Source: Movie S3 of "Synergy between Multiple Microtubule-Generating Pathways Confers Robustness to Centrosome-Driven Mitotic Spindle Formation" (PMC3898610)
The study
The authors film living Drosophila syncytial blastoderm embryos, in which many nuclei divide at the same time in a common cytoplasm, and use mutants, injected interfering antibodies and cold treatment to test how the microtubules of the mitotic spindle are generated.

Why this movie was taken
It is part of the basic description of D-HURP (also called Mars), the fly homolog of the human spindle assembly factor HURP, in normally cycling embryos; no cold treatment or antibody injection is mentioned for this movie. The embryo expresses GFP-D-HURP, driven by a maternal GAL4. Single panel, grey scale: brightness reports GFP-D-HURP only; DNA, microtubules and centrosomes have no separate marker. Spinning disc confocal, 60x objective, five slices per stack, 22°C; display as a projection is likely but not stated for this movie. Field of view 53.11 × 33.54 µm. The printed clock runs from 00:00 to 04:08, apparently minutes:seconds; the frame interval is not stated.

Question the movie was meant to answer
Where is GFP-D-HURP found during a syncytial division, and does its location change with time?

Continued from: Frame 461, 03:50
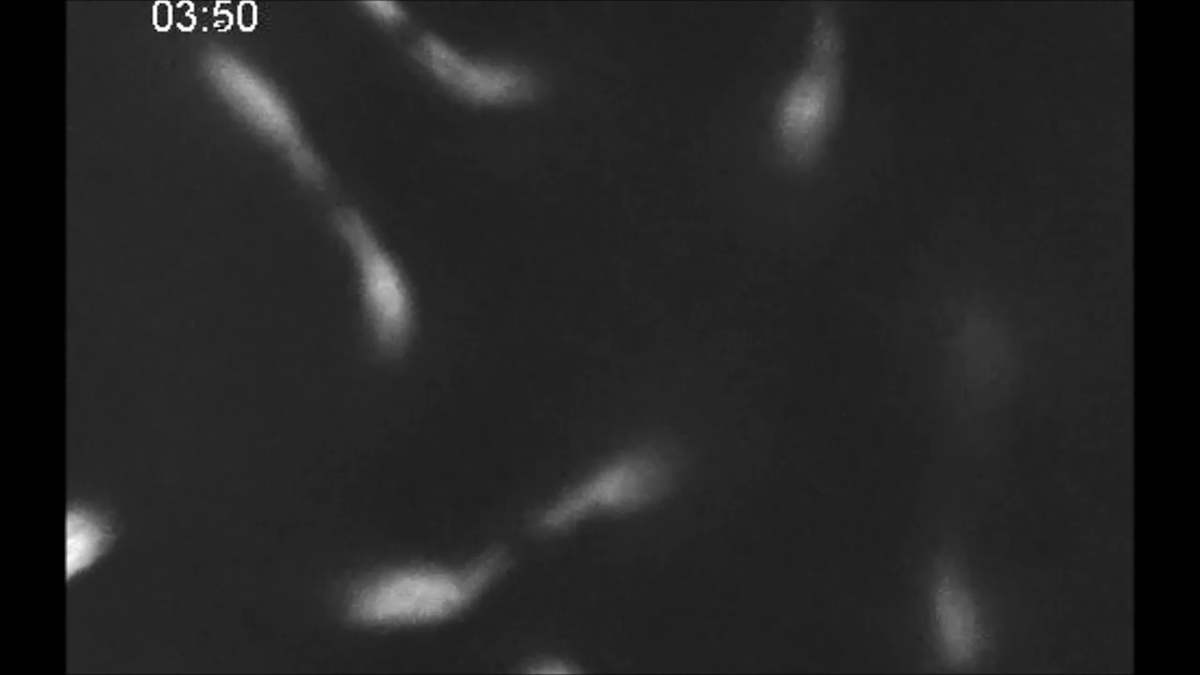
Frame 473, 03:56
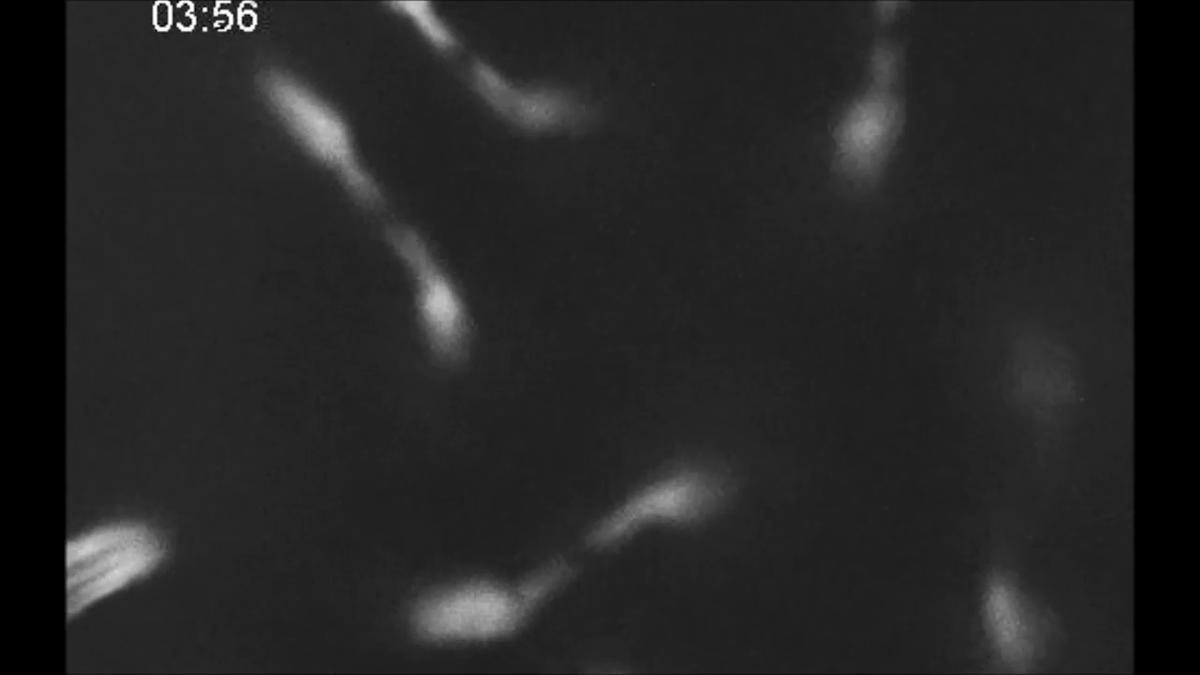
The late anaphase/early telophase spindles are continuing to resolve each D-HURP half into a compact outer body and a thin inward stalk, without elongating further. In the left spindle, the upper half gains a clear shoulder where body meets stalk, and the lower body shortens into a rounder spot. The central spindle loses perhaps 0.5–1 µm end to end, too little to separate relaxation from tilt. Bundling of interpolar microtubules is likelier than their wholesale loss, because tubulin in this study's control embryos gathers between the daughters at this stage. The bodies could be D-HURP on remaining polar fibres or gathering at daughter nuclei; none is yet a clearly refilled nucleus.

The cytoplasmic flow, carrying all spindles about 3 µm, brings another spindle into view at the left edge. Its broad end holds bright, D-HURP-coated parallel bundles separated by dark slits, so it probably lags its neighbours, as in a mitotic wave, although sharper focus could help. Its midzone and other pole are out of view, so this could be one end of a metaphase spindle or one half of an anaphase spindle.

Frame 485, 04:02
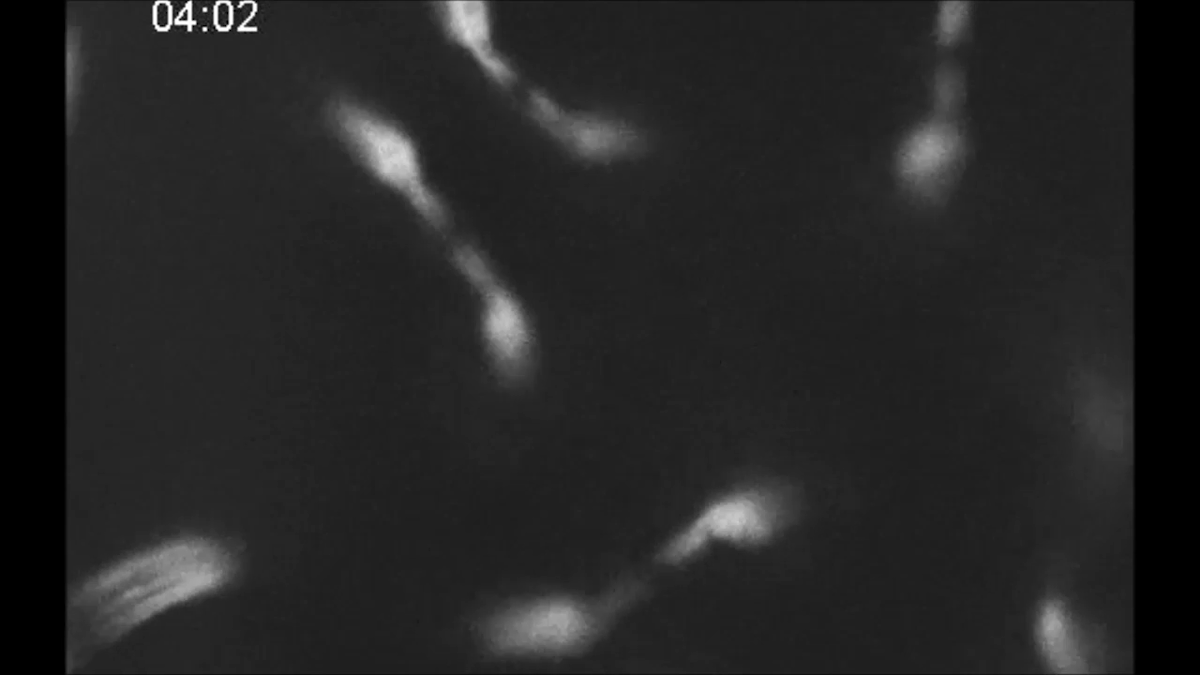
The late anaphase/early telophase spindles are drawing D-HURP into more compact outer bodies as they shorten slightly: the left and central ones each lose roughly 0.5–1 µm end to end. In the left spindle's upper half, the bright region shortens and broadens beside the stalk, while the outer end towards the pole becomes a dimmer taper. The central spindle's right-hand half likewise condenses into a brighter, sharply angled body. Brightness lying just inside the pole would suit D-HURP gathering around a daughter nucleus, perhaps by early re-import, more than simple retention at centrosomes. In this study's control embryos, histone-labelled daughters sit just there, between polar aster and midzone. Fibre loss or tilt could still look similar, and no smooth, refilled nucleus is visible.

Thin stalks and D-HURP-poor gaps persist, so D-HURP still avoids the middle of the interpolar bundle. Flow, another 3–4 µm, exposes more of the lagging spindle at the left edge. Its parallel bundles extend over about 8 µm without a clear midzone gap, but one anaphase half-spindle in this embryo is about that long, so its stage stays open while its far end is hidden.

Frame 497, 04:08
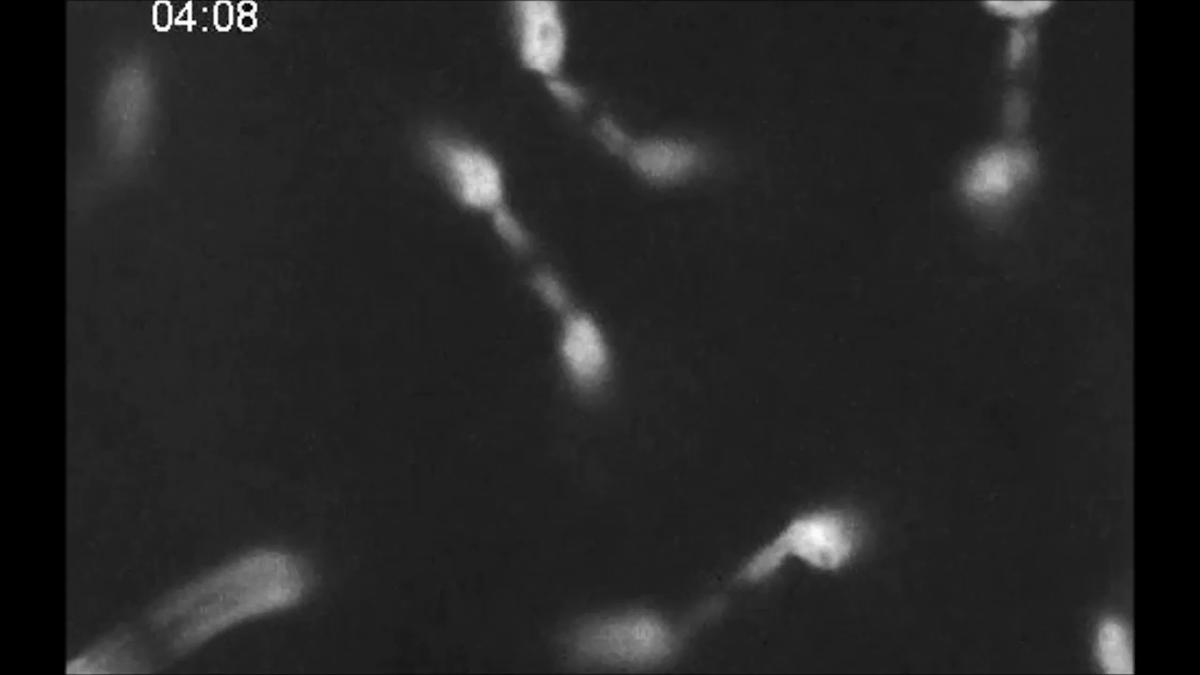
The telophase spindles are gathering D-HURP into rounder bodies, while the signal on the remaining polar fibres fades. The left spindle loses about 1–1.5 µm end to end as its outer tapers shrink, yet its two bodies stay roughly 10 µm apart, so D-HURP loss from fibres or fibre disassembly fits better than the daughters moving together. The central spindle's right-hand body brightens strongly, the left spindle's bodies only slightly, and the cytoplasm dims a little, as expected if protein is being collected from it, though bright spindles entering the brightness-balanced frame could do the same. The stalks thin and a notch now separates the left spindle's upper body from its stalk. The upper neighbour's body has a small dark centre, perhaps unlabelled chromatin or a re-forming nucleus enclosed by D-HURP. This strengthens the case for gathering at daughter nuclei, but import through a rebuilt envelope is not shown.

Flow brings more of the lagging spindle into view, exposing a D-HURP-poor midzone and the start of its second half, so it is in anaphase, behind its neighbours.

Across this division, D-HURP moves from nucleus to poles, with nearly half released to the cytoplasm, then along spindle fibres, to separated half-spindles and finally compact bodies near the probable daughter nuclei.

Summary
The syncytial nuclei share a cytoplasm and divide nearly together. Each stores D-HURP until mitosis, then loads part of it onto its spindle and releases much of the rest. At 00:00 D-HURP is concentrated in the nuclei, several times above the cytoplasm. From about 00:14 it gathers at two opposite poles, probably where the envelope opens first and microtubules enter. Between 00:01 and about 00:50 each whole nucleus loses some 40–50% of its signal above cytoplasmic level, while the cytoplasm brightens by over a third and short-lived halos surround the central and rightmost nuclei. D-HURP therefore leaks out as the envelope opens. Between 00:25 and 00:45 the retained protein coats fibres that extend inward and form bipolar spindles. From 00:52 to 02:23 the bundles rearrange, align and slim, and the central spindle lengthens from about 11 to 15 µm before any midzone split, plausibly by motor-driven sliding.

By 02:54 D-HURP has largely left the midzone and marks two half-spindles. The poles separate by a further 2–3 µm by 03:23, close to the published anaphase B rate (PMC3080273), and elongation has nearly stalled by 03:40. By 04:08 D-HURP lies in compact bodies with thin inward stalks, probably near re-forming daughter nuclei. Chromosomes, tubulin and envelope are unmarked, so stages are inferred; prometaphase and metaphase cannot be separated.

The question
The movie clearly answers that D-HURP's location changes with time. It is nuclear at 00:00, polar by 00:14–00:25 while also spreading into the cytoplasm until about 00:50, on inward fibres by 00:39, and along the spindle at 01:16. It occupies two half-spindles with a depleted midzone from 02:54 (clear at 03:23), and compact bodies with stalks at 04:08. Asters are never visibly labelled.

It answers only partly which structures these are. Kinetochore fibres cannot be told from other spindle fibres, and neither chromatin association at 00:00 nor nuclear re-import at 04:08 is established. Display brightness seems balanced frame by frame, so amounts are relative. Return to a full interphase nucleus is not filmed, and D-HURP's function is not tested.

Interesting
1. D-HURP labels inward fibres but no visible asters (00:32–01:16), although nearly half the nuclear signal has been released by 00:50. Confinement alone is therefore a weak explanation; Ran-dependent binding near chromatin, or dilution, could explain it. Other work also found no Mars on centrosomal microtubules (PMC3617137). The absence of visible label is fairly certain; the cause is not. Test: co-image tubulin and an envelope marker, and use a D-HURP that cannot bind importin.

2. The anaphase midzone loses D-HURP although the labelled halves do not shorten by 03:23, and a gap persists between the stalks at 04:08. This study's tubulin-labelled controls keep dense midzone microtubules, so D-HURP probably avoids or leaves them. Other work assigns this exclusion to Mars's C-terminal region and its phosphorylation (PMC3617137), which argues against simple release by dephosphorylation. The gap is secure; the mechanism is a guess. Test: co-image tubulin and Feo, the fly PRC1 homolog, and film phosphorylation-site mutants.

3. One pole often gains D-HURP first, and neighbouring nuclei differ by about ten seconds (00:14–00:32); their leakage is staggered too. Envelope opening or centrosome maturation may differ between poles. I am moderately sure, because tilt could hide a pole. Test: film centrosomes with a fluorescent nuclear tracer in full volumes, and compare which pole leaks first.

